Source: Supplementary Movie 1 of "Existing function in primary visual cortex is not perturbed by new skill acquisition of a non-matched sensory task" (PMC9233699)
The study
The authors train awake, head-fixed mice to control an auditory cursor with the activity of six V1 excitatory neurons (an optical brain-computer interface, BCI), and test whether this affects visual responses.

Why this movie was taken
It illustrates the selection of direct neurons and target threshold, from a baseline recording made before BCI training, in the dark, without sound or reward. Excitatory neurons express GCaMP6f (Emx1 or Slc17a7 Cre line; brighter when calcium rises), filmed by two-photon microscopy. Single grey panel; the six yellow circles presumably mark the six candidate neurons. Three count positively and three negatively in a control signal (summed Z-scores); which is which is not labelled. The 'Target threshold' box is presumably an indicator of the control signal reaching threshold. A frame number is printed, not time. Acquisition was 15.5 Hz, with the signal binned by three frames (194 ms); playback timing and scale are not stated.

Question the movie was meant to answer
How does spontaneous activity in the circled neurons vary, and when, if at all, does their combined signal reach the target threshold?

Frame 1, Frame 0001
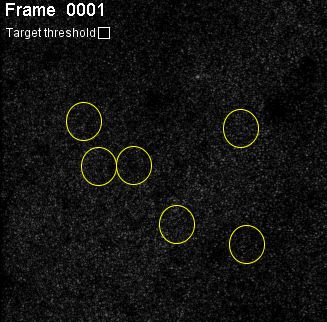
This patch of primary visual cortex contains excitatory neurons embedded in neuropil, a dense mesh of their dendrites and axons. When one of these neurons fires, voltage-gated channels admit calcium, GCaMP6f binds it and brightens, and the signal then fades over hundreds of milliseconds as calcium is pumped out, so each flash is a slow, smoothed report of a spike or burst. In darkness, V1 activity is thought to come mainly from recurrent, thalamic and feedback input; running has little average effect on its excitatory cells in the dark (PMC5030095, PMC5946730), although single cells differ. The experiment asks how often six chosen neurons, presumably the circled ones, spontaneously produce the right pattern: three active while the other three stay quiet. That chance rate lets a threshold be set that is reachable but uncommon before the mouse learns anything.

At this moment the circled neurons are at or near resting calcium, since none stands out from the dim, grainy neuropil; GCaMP6f is faint at rest, so silent cell bodies are hard to see. One small bright spot outside the circles may be an active process or part of a cell, though one frame cannot show that. The threshold box is empty, consistent with a control signal below target.

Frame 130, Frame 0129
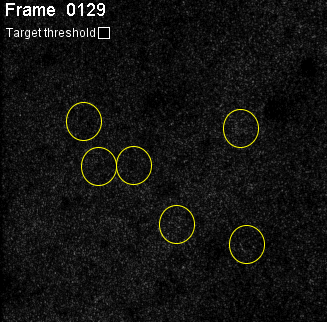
The network produces its first target crossing, after a long quiet stretch, when the upper-right neuron fires. Its calcium jumps between frames 109 and 111 to about ten times the spread of its resting noise, and a partial cytoplasmic ring shows. The threshold box fills at 113, stays filled through 117 and is empty again at 119. The upper-left cell is at rest throughout, so one burst in the upper-right neuron is apparently enough, which argues that it counts positively. The box empties while this cell is only slightly dimmer, so the crossing was marginal, and the box does not latch.

The neuron nearest the lower-right corner fires just before, peaking at 107 and almost at rest by 111. The box is empty during its transient; if it counts negatively, its return to rest would have helped the crossing. The other four candidates show no clear rise. By 127 the upper-right neuron is back at rest, and a small new rise begins at 129.

Outside the circles, the small spot noted at the start flares again around 37 to 45, which favours a real, intermittently active cell or process. A few other spots and a short curved segment, perhaps a dendrite or the rim of a cell body, brighten around 89 to 93 and again at 109 to 111.

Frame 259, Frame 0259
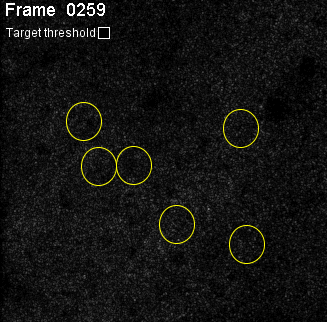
The upper-right neuron gives a second, smaller transient straight after its first, and this one stays below target. It peaks around frame 131 and is back near rest by 135, probably from only a few spikes. Its rise is about two thirds of the one that reached target near 113, and the box stays empty, so the control signal apparently grades with burst size. The other five candidates stay near rest throughout.

The most persistent activity belongs to an element outside the chosen set, the spot seen at the start, above and to the left of the upper-right circled neuron. It brightens at 151, dims, peaks again at 161, fades by 173, recovers at 181, falls silent by 191 and fires again from 197 to about 209. Calcium that keeps returning at one place means repeated activity, not one slow decay. The bright core is small for a whole cell body but carries a dim halo of nearly cell-body size, so it is probably a process or the cap of a soma lying mostly outside the imaging plane.

Other points flash once: one toward the bottom edge at about 199 to 209, one between the two lowest circled neurons at 207, and one near the lower-left corner from about 217 to 227. These brief signals recruit no candidate, as expected of sparse spontaneous firing.

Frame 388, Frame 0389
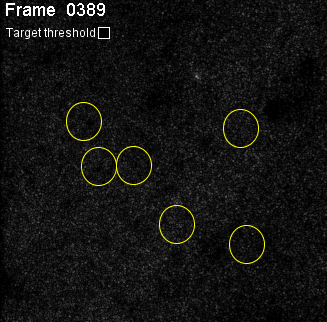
The upper-right neuron fires one small, brief transient while the rest of the chosen set stays silent, and the combined signal does not reach target. Its cell body brightens by frame 275, peaks at 277 to 279 and is back at rest by 285. The rise is smaller than the one that filled the box near 113, and the box stays empty throughout, which again suggests that a larger burst is needed. The other five candidates show no rise above noise. Smaller events could be hidden, because under ordinary population imaging only a minority of single spikes are detected with this class of sensor, often below 10% (PMC8060029).

Outside the set, the point near the lower-left corner flashes again around 289. A compact structure beside the lower-middle circled neuron lights up strongly from 325 to about 337, while that neuron itself stays dim; it may be a process or part of a neighbouring cell. The recurrently active element above and to the left of the upper-right neuron brightens at 389 after a long silence. None of these events spreads to the circled neurons, as expected when spontaneous firing is sparse and uncoordinated.

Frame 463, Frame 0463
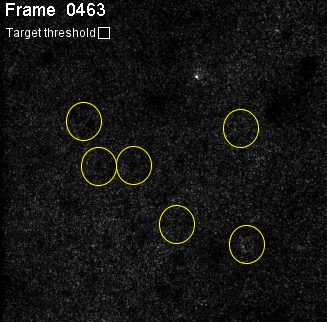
The lower-right neuron gives its largest calcium rise so far and does so alone, without moving the combined signal to target. It is at rest through frame 443, jumps across its cell body at 445, peaks at 447, stays raised with a second small peak near 457, and is fading by 463. Calcium held up for more than ten frames points to repeated firing and not one short burst. The other five candidates show no convincing rise, and the box stays empty throughout. This rise stands further above its own resting noise than the upper-right neuron's did when that cell filled the box near 113, so the lower-right neuron probably does not count positively; if it counts negatively, it pulls the signal down.

Outside the set, the recurrent element above and to the left of the upper-right circled neuron peaks around 391, fades through 401, is silent by 413, then flares again at 463 at the same place, with a dim halo. This repeated activity supports one recurrently active element, probably a process or part of a soma. Another spot near the upper-right corner is visible from about 449 to 453 and faintly again at 463.

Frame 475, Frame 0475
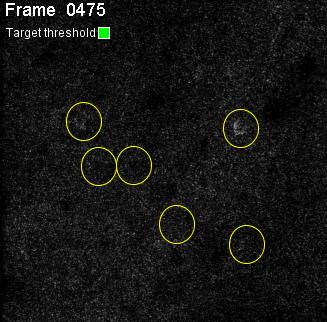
Two of the six candidate neurons now become active nearly together, and their combined signal reaches target for a second time: the threshold box is empty at frame 473 and filled at 475. The upper-right neuron leads. It glimmers weakly from about 465, then jumps by 475 to its strongest rise so far, with a curved bright edge that fits GCaMP6f in cytoplasm around a dim nucleus. The upper-left neuron begins a fainter rise at about 473. Both probably fired short bursts, perhaps from shared input, though chance overlap is possible.

The upper-right neuron was also the active cell at the first crossing, so a positive sign for it is now well supported; the upper-left cell's contribution is still small. Meanwhile the lower-right neuron's calcium has returned to rest by about 471, which would help if that neuron counts negatively. The other three show no clear rise.

Outside the set, the recurrently active element peaks around 465 and fades gradually to near rest as calcium clears, so its flare comes before the crossing and does not drive it.

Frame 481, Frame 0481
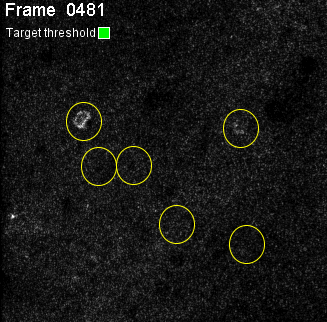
The upper-left neuron now fires strongly as the upper-right neuron's calcium clears, so activity passes from one candidate to the other while the box stays filled. The upper-left cell remains faint through frame 477, rises clearly by 479 and is brighter still at 481, which suggests a burst with spikes adding calcium faster than it is removed. Its bright ring is cytoplasmic GCaMP6f around a nucleus that largely excludes the sensor. The upper-right cell holds its ring at 477, then fades. Its burst has probably slowed or ended.

The sustained crossing suggests that the upper-left neuron also counts positively, since a strong negative contribution should pull the signal down; the box did not latch at the first crossing, so it presumably reports the present signal. The other four candidates stay near rest, apart from a marginal flicker in the right-hand cell of the touching pair near 479, so negative neurons offer little opposition.

Activity also spreads beyond the chosen set. Many small processes and cell fragments scattered across the field brighten between 477 and 481, including one near the left edge, against about one at a typical moment. Such breadth favours a shared network event over two neurons firing together by chance, although it does not identify the source.

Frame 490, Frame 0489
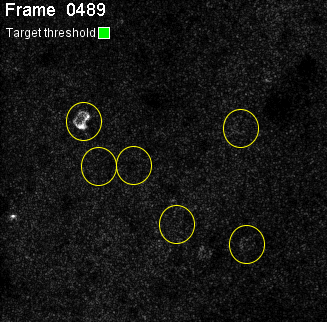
The upper-left neuron now carries the control signal almost alone. Its cytoplasmic ring brightens further to a peak around frame 487 and is nearly as bright at 489. With calcium being cleared all the while, this continued rise and plateau point to repeated spiking rather than the fading tail of one short burst, although GCaMP6f cannot resolve individual spikes. The upper-right neuron dims steadily to almost rest, as expected if its burst has ended.

The threshold box stays filled despite that loss, which strengthens the case that the upper-left neuron counts positively. So one strongly active cell may hold the summed signal at target while the others are quiet. The lower-right neuron shows a faint glow at 489, too weak to call a new transient or to reveal its sign.

Outside the set, the spot near the left edge peaks around 483 and stays bright throughout, so its activity is more sustained than the single flash noted earlier. An uncircled cell between the two lowest circled neurons glows faintly at 487 and 489, probably a weak transient. The wider activity is already thinning out.

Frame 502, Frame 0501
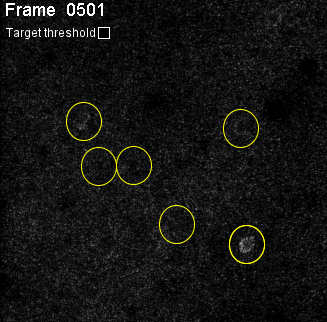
The upper-left neuron has stopped firing strongly, and the combined signal drops below target as calcium leaves its cytoplasm and the lower-right neuron begins to fire. The upper-left ring dims steadily from 489 and is only a trace by 501; fitted as one exponential its decay takes about 7 frames, or 0.45 s if printed frames are raw acquisitions, plausible for GCaMP6f after a burst. The box is still filled at 493 but empty at 495, while the ring remains bright at about half its peak and the upper-right neuron shows a small new rise. Loss of positive drive is therefore only part of the explanation.

The lower-right neuron brightens in the same step: it is at rest at 493, rising at 495, clear by 499 and strongest at 501, its largest transient so far. That timing is what a negatively counted cell would produce, its onset subtracting from a signal still held up by the upper pair. The box stays empty as its calcium climbs, which makes a positive sign unlikely.

Outside the set, the left-edge spot is nearly gone by 495, and the uncircled cell between the lowest circled neurons flickers up again at 497 to 499 before returning to rest by 501.

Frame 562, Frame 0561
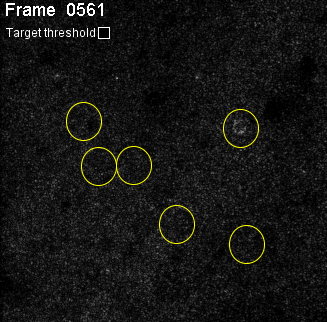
The candidate neurons return to firing one at a time, and no single transient has yet carried the combined signal to target. The lower-right neuron's calcium clears almost to rest by frame 513, then leaps across the cell body between 513 and 515, peaks at 517 as its strongest event so far, and is nearly gone by 533. A third, smaller transient runs from 543 to about 551. Each fall followed by a sharp return marks a separate burst rather than one long decay. The box is empty during all of them. The 517 event stands more than three times as far above resting noise as the upper-right neuron's did at the first crossing, so weakness is a poor explanation; this neuron probably counts negatively.

The upper-right neuron fires again at the end, silent at 559 and showing its cytoplasmic ring at 561. The box is still empty. At 111 a rise of the same size also preceded the filled box by one sampled step, so the signal, which is averaged over three frames, may still be building. The upper-left cell is silent.

Outside the set, a ring-shaped cell in the upper-right corner fires at 503 and fades by about 509, and a tiny process-like spot flashes to the lower left of the paired circles around 553.

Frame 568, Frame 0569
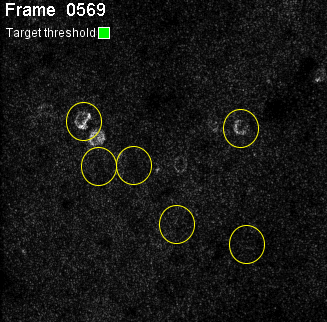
The local network moves from isolated firing to a brief synchronous event, and the two candidates that drove the first crossing are recruited together again. By frame 563 the upper-right neuron has brightened, the upper-left shows a faint ring, and the threshold box has filled. The upper-left neuron then climbs to a strong ring by 569, while the upper-right stays active; the other four show no clear rise. This repeats the earlier order, upper-right then upper-left, and strengthens the case that both count positively. Frame 561 probably caught the signal still building.

Several uncircled cells also light up by 563: one touching the upper-left circle, a ring-shaped cell beyond the paired circles, another left of the upper-right candidate, and small bright processes. Such co-activation favours shared input, perhaps recurrent or arousal-related, over chance overlap. The cell beside the upper-left candidate is filled rather than ringed, possibly because the imaging plane misses its nucleus or its nucleus contains sensor.

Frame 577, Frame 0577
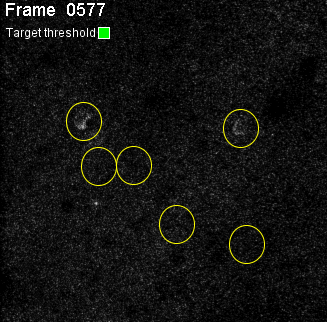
The synchronous event is ending: firing has probably stopped or slowed in most of the recruited cells, and calcium is now being cleared from them. The upper-left and upper-right candidates are brightest around frame 571, then dim together through 577, though both still show cytoplasmic signal. The other four stay near rest. The threshold box remains filled, so the summed residual calcium of this pair apparently still meets target. At 495 the upper-left ring was at least as bright and the box was empty, but the lower-right neuron was rising then and is silent now, which fits a negative sign for it. The control signal outlasts the likely spiking because the sensor and calcium clearance are slow.

The uncircled cells drop out sooner. The filled cell touching the upper-left circle peaks near 567, is down to about half by 573 and almost gone at 577, and the ring-shaped cell is lost by about 575, so they probably fired fewer spikes or stopped earlier. Because the box outlasts that neighbour's glow, stray light from it is unlikely to sustain the crossing. A tiny spot, perhaps a bouton or dendritic segment, appears below the paired candidates at 575 and persists, after the main event.

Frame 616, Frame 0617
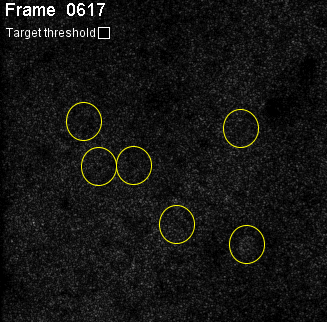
The synchronous event gives way to a lull, as calcium clears from the two candidates that carried the crossing and neither fires strongly again. The upper-left neuron has faded to a trace by frame 583, while the upper-right still holds a moderate cytoplasmic signal and the threshold box remains filled. By 589 both are near rest and the box is empty. The upper-right neuron therefore probably supplies much of the late control signal, which supports a positive sign for it, although binning over three frames could make the box lag slightly.

All six stay quiet through 609. The lower-right neuron then shows a faint glow across its cell body at 617, probably a small transient, with the box still empty. As at 501 and 521, it is active while the upper pair is quiet. That fits a negatively counted cell, but so few events could alternate by chance.

Outside the set, the tiny spot below the paired candidates is gone by 583, so its activity was brief.

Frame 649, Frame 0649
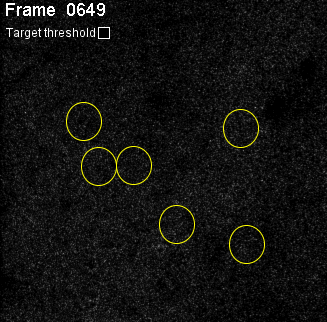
The lower-right neuron fires alone again, and its burst does not move the combined signal to target. Its weak glow at 617 dips by 621, returns at 627 and peaks around 631 to 633 as a curved cytoplasmic edge beside a dimmer centre, probably the nucleus. It then fades through 637 and 643 to rest by about 647, roughly 1 s if printed frames are raw acquisitions, which fits calcium clearance after a short burst. The earlier glow was probably a separate, smaller event.

The other five candidates stay near rest and the box is empty throughout. This neuron has now been active many times without starting a crossing, including its much larger burst at 517, so a negative weight is the likeliest reading; simple weakness no longer explains it well.

Outside the set, a tiny spot toward the lower-left corner is faint at 633, flares at 637 and is gone by 649, while another near the upper-right corner is visible from 627 to 637, where a spot also flashed around 451. Both are probably boutons or dendritic segments, and no wider recruitment like that at 563 accompanies them.

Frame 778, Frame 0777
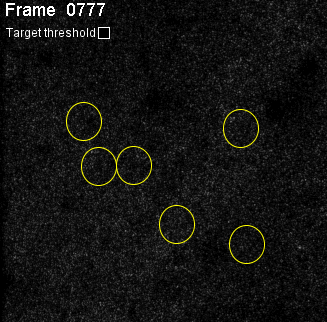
The network returns to its sparse spontaneous state, and the six candidate neurons stay at or near resting calcium, leaving the control signal with little input. The lower-right neuron, already back at rest, shows only two slight rises around frames 741 and 750, too small to be sure of. The upper-right neuron and the other four do not rise above noise.

Activity outside the set is brief and scattered. A small structure just below the upper-right candidate lights up at about 691 to 693 and again at 719, while that neuron stays silent, so it is probably another cell's process. A tiny spot toward the left edge is active around 713 to 719. The brightest event is a point to the right of the lower-right candidate, from 765 to 773. All are probably boutons, dendritic segments or parts of cells, and none recruits neighbours.

The threshold box is empty throughout. This long lull fits the idea that crossings cluster in occasional episodes of co-activation and do not occur at a steady rate.

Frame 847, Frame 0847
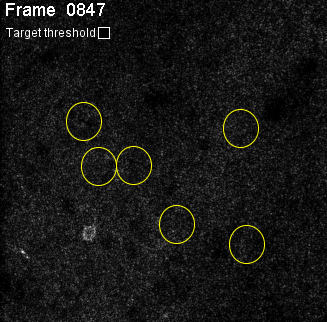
The long lull ends outside the chosen set: an uncircled neuron below the paired candidates, silent through frame 845, shows a strong calcium rise by 847. Its complete cytoplasmic ring around a dim nucleus marks it as a whole cell body cut through its middle, and the size of the rise suggests a burst rather than a single spike. The rise takes about two frames, roughly 0.1 s if printed frames are raw acquisitions, as expected for calcium entry during firing.

A thin, beaded streak toward the left edge lights up from about 841, probably an axon with boutons or a short dendritic segment, and a disc-like cell near the lower-left corner glows at 843. Both start before the strong neuron, so it is unlikely to be their source; shared input could still link them, and chance remains possible.

Among the six candidates only the lower-right neuron stirs, with a brief small transient at about 831 that is over by 837. The threshold box is empty throughout. Strong firing by a nearby neuron does not by itself move the control signal, which reads only its chosen cells.

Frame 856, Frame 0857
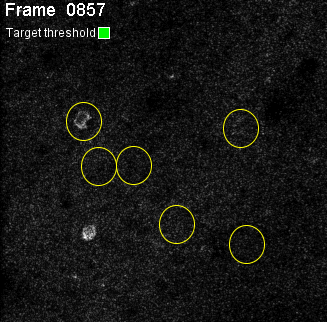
A broad episode of local co-activation builds, and this time the upper-left candidate apparently carries the control signal to target almost alone. Its cytoplasmic edge appears at frame 851, the threshold box fills by 853, and the ring strengthens through 857, consistent with continued spiking. The other candidates show no convincing rise while the box fills; the upper-right has only a faint, ambiguous glow at 857. This strongly supports a positive sign for the upper-left neuron. The first crossing was carried by the upper-right cell in the same way, so one large burst in either of them appears sufficient.

Uncircled elements lead. The neuron already active at 847 brightens to a peak at 853, then dims. A ring-shaped cell beside the paired candidates and small processes below light up at 849; that cell is faint by 853, so it probably fired only briefly. The filled cell touching the upper-left circle, strongly active in the synchronous event near 567, gives a weak glow at 851 to 853. The staggered recruitment suggests loosely shared or recurrent input, but order alone cannot show that one cell drives another.

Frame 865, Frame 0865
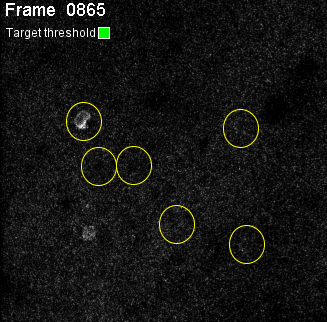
The upper-left neuron keeps firing and holds the control signal at target almost by itself, while the uncircled neuron that led this episode goes quiet. The candidate's cytoplasmic rim brightens further by about frame 861, most strongly along its lower edge, and stays bright through 865. Because calcium is being cleared all the time, this plateau implies continued spiking. The threshold box stays filled, and the upper-right neuron's faint glow never becomes a transient, which reinforces the view that a large burst in one positive cell is enough. The other four stay near rest, so no negative neuron visibly opposes it.

The uncircled neuron below the pair dims steadily from 857 to a weak, even disc by 865, so its spiking has probably stopped or slowed. Its loss of a clear ring could reflect slower-decaying signal in or over the nucleus, or simply noise. The two cells' diverging time courses argue against tightly shared drive, though a common trigger remains possible. A tiny process near the bottom edge flares around 859 to 861 and is gone by 865.

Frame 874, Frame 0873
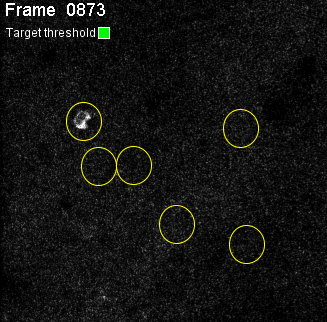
The upper-left neuron fires a further burst on top of its earlier activity and keeps the control signal at target. Its cytoplasmic rim jumps in brightness between frames 865 and 867, stays near its strongest level through 871, and begins to dim by 873. Such a rise requires new calcium entry, so residual calcium from the earlier burst cannot explain it; spiking has probably slowed by the end. The box stays filled at every sampled moment and the other five candidates remain near rest, so this one cell is still driving the crossing, unopposed by any visible negative activity.

The uncircled neuron that led the episode clears its calcium over the same interval, from a weak disc at 865 to almost nothing by 873. The small spot above it is gone by 869, possibly because it belongs to the same cell. A point-like process with a faint thin extension near the bottom edge flares at 871 and fades by 873, possibly the element active near 859.

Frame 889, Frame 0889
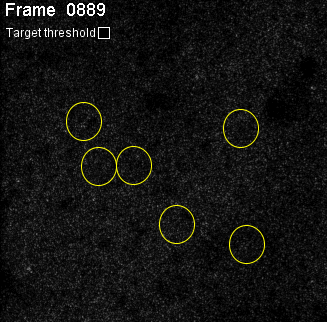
The upper-left neuron has stopped firing strongly, and the control signal falls below target as its calcium is pumped out and unbinds from GCaMP6f. Its cytoplasmic ring loses more than half of its brightness between frames 873 and 877, then fades more slowly to a trace by 885 and is near rest at 889. This fast-then-slow fall, with no rebound, is what clearance without further bursts should produce; its time constant is about 5 to 6 frames, or roughly 0.35 s if printed frames are raw acquisitions.

The threshold box is still filled at 877 but empty at 879, while the cell body remains visibly above rest, so target demands fairly recent strong firing rather than any detectable calcium. At 495 the box emptied while this cell was brighter than it is now, but the lower-right neuron was rising then. Here the other five candidates show no clear rise, so the drop needs no negative neuron to explain it; loss of one positive input is enough. The bottom-edge process is also silent by 877, and no wider recruitment follows.

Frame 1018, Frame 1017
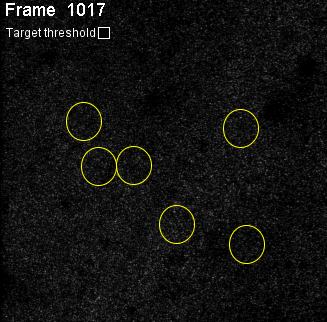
The network falls back into sparse spontaneous activity, but the upper-left neuron fires twice more, weakly, before going quiet. Already near rest at 889 to 891, it shows a small transient peaking at frame 897 and another at 903 to 905, and is at rest from about 909. Neither fills the threshold box: each reaches only about a fifth of its last burst's peak, so the signal stays below target. A point on the edge of its circle brightens around 893 to 901, overlapping the first transient; it could be one of this neuron's own processes, though no connection is visible. The other five candidates stay near rest.

Activity outside the set is small and mostly unsynchronised. The recurrent element above and to the left of the upper-right candidate fires clearly from 905 to 913, and another point flashes nearby at about 929 to 933. At 975 a point near the bottom edge flares brightly while a fainter patch appears left of the paired candidates; both are gone by 997. These are probably boutons, dendritic segments or parts of cells, and their coincidence could be chance.

The box stays empty to the end. This second long lull again fits crossings that cluster in occasional active episodes.

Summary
Excitatory neurons in dark V1 fire sparsely. Each burst admits calcium, GCaMP6f brightens, and the signal fades as calcium is cleared, so the control signal reads a slow, smoothed version of spiking. The upper-right neuron fired alone from 111 to about 123, just after a brief lower-right transient, and the box filled for the first time. Small upper-right transients near 131 and 279, and a lower-right one from 445 to 463, did not reach target. The upper-right and then upper-left neurons fired from about 473, giving a second crossing, which ended as the lower-right neuron began to fire. That neuron then fired near 501, 517 and 545 without a crossing. Around 563 the upper pair fired with many uncircled cells, giving a third. The lower-right neuron was active again from 617 to 643. After a lull, an uncircled neuron fired by 847, and the upper-left neuron drove a fourth crossing largely alone. Activity then stayed sparse to 1017. If printed frames are raw acquisitions, the movie spans about 66 s, and the decay time constants of 5 to 7 frames become 0.3 to 0.5 s, plausible for GCaMP6f.

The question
The movie answers this largely. Spontaneous activity is rare and unevenly shared: the upper-left, upper-right and lower-right neurons show clear transients, while the other three show none that is convincing. The box fills four times: 113 to 117, 475 to 493, 563 to 585, and 853 to 877, about 7% of frames. Two crossings are carried nearly alone, the first by the upper-right neuron and the fourth by the upper-left, so both almost certainly count positively. The lower-right neuron is probably negative: its largest burst, at 517, leaves the box empty, and its rise at 495 coincides with the end of the second crossing. A summed, normalised signal with three positive and three negative cells misses the box state in 8 of 509 frames with that sign, against 21 if the lower-right neuron is positive. The signs of the three quiet neurons cannot be told, and the true Z-scores and threshold are not shown.

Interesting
First, the last three crossings come with broad recruitment: about 18 to 38 small elements across the field are active at their height, against about one typically. The upper-right neuron rises before the upper-left in both paired crossings. They may belong to a loosely shared ensemble. Confidence is high for the co-activation, low to moderate for the order, with only two episodes. Longer recordings, correlations against shuffled data, and pupil and running measurements could test this; in darkness running has little average effect on V1 excitatory cells (PMC5030095, PMC5946730), so recurrent input or arousal without running deserves attention.

Second, the lower-right neuron's clear bursts (447, 501, 517, 545, 631) come while the upper pair is quiet or fading. This could reflect competing ensembles or inhibition, but chance is quite possible; confidence is low. Cross-correlation over many events, then single-cell optogenetic stimulation while imaging the others, would test it.

Third, the uncircled cell touching the upper-left circle is filled rather than ringed when it fires near 567. The plane may miss its nucleus, or sensor may have entered the nucleus, which in other work accompanies strong or prolonged expression and altered calcium responses (PMC9699699). Confidence in the filled shape is high, in its cause low. A z-stack with a nuclear marker would decide.

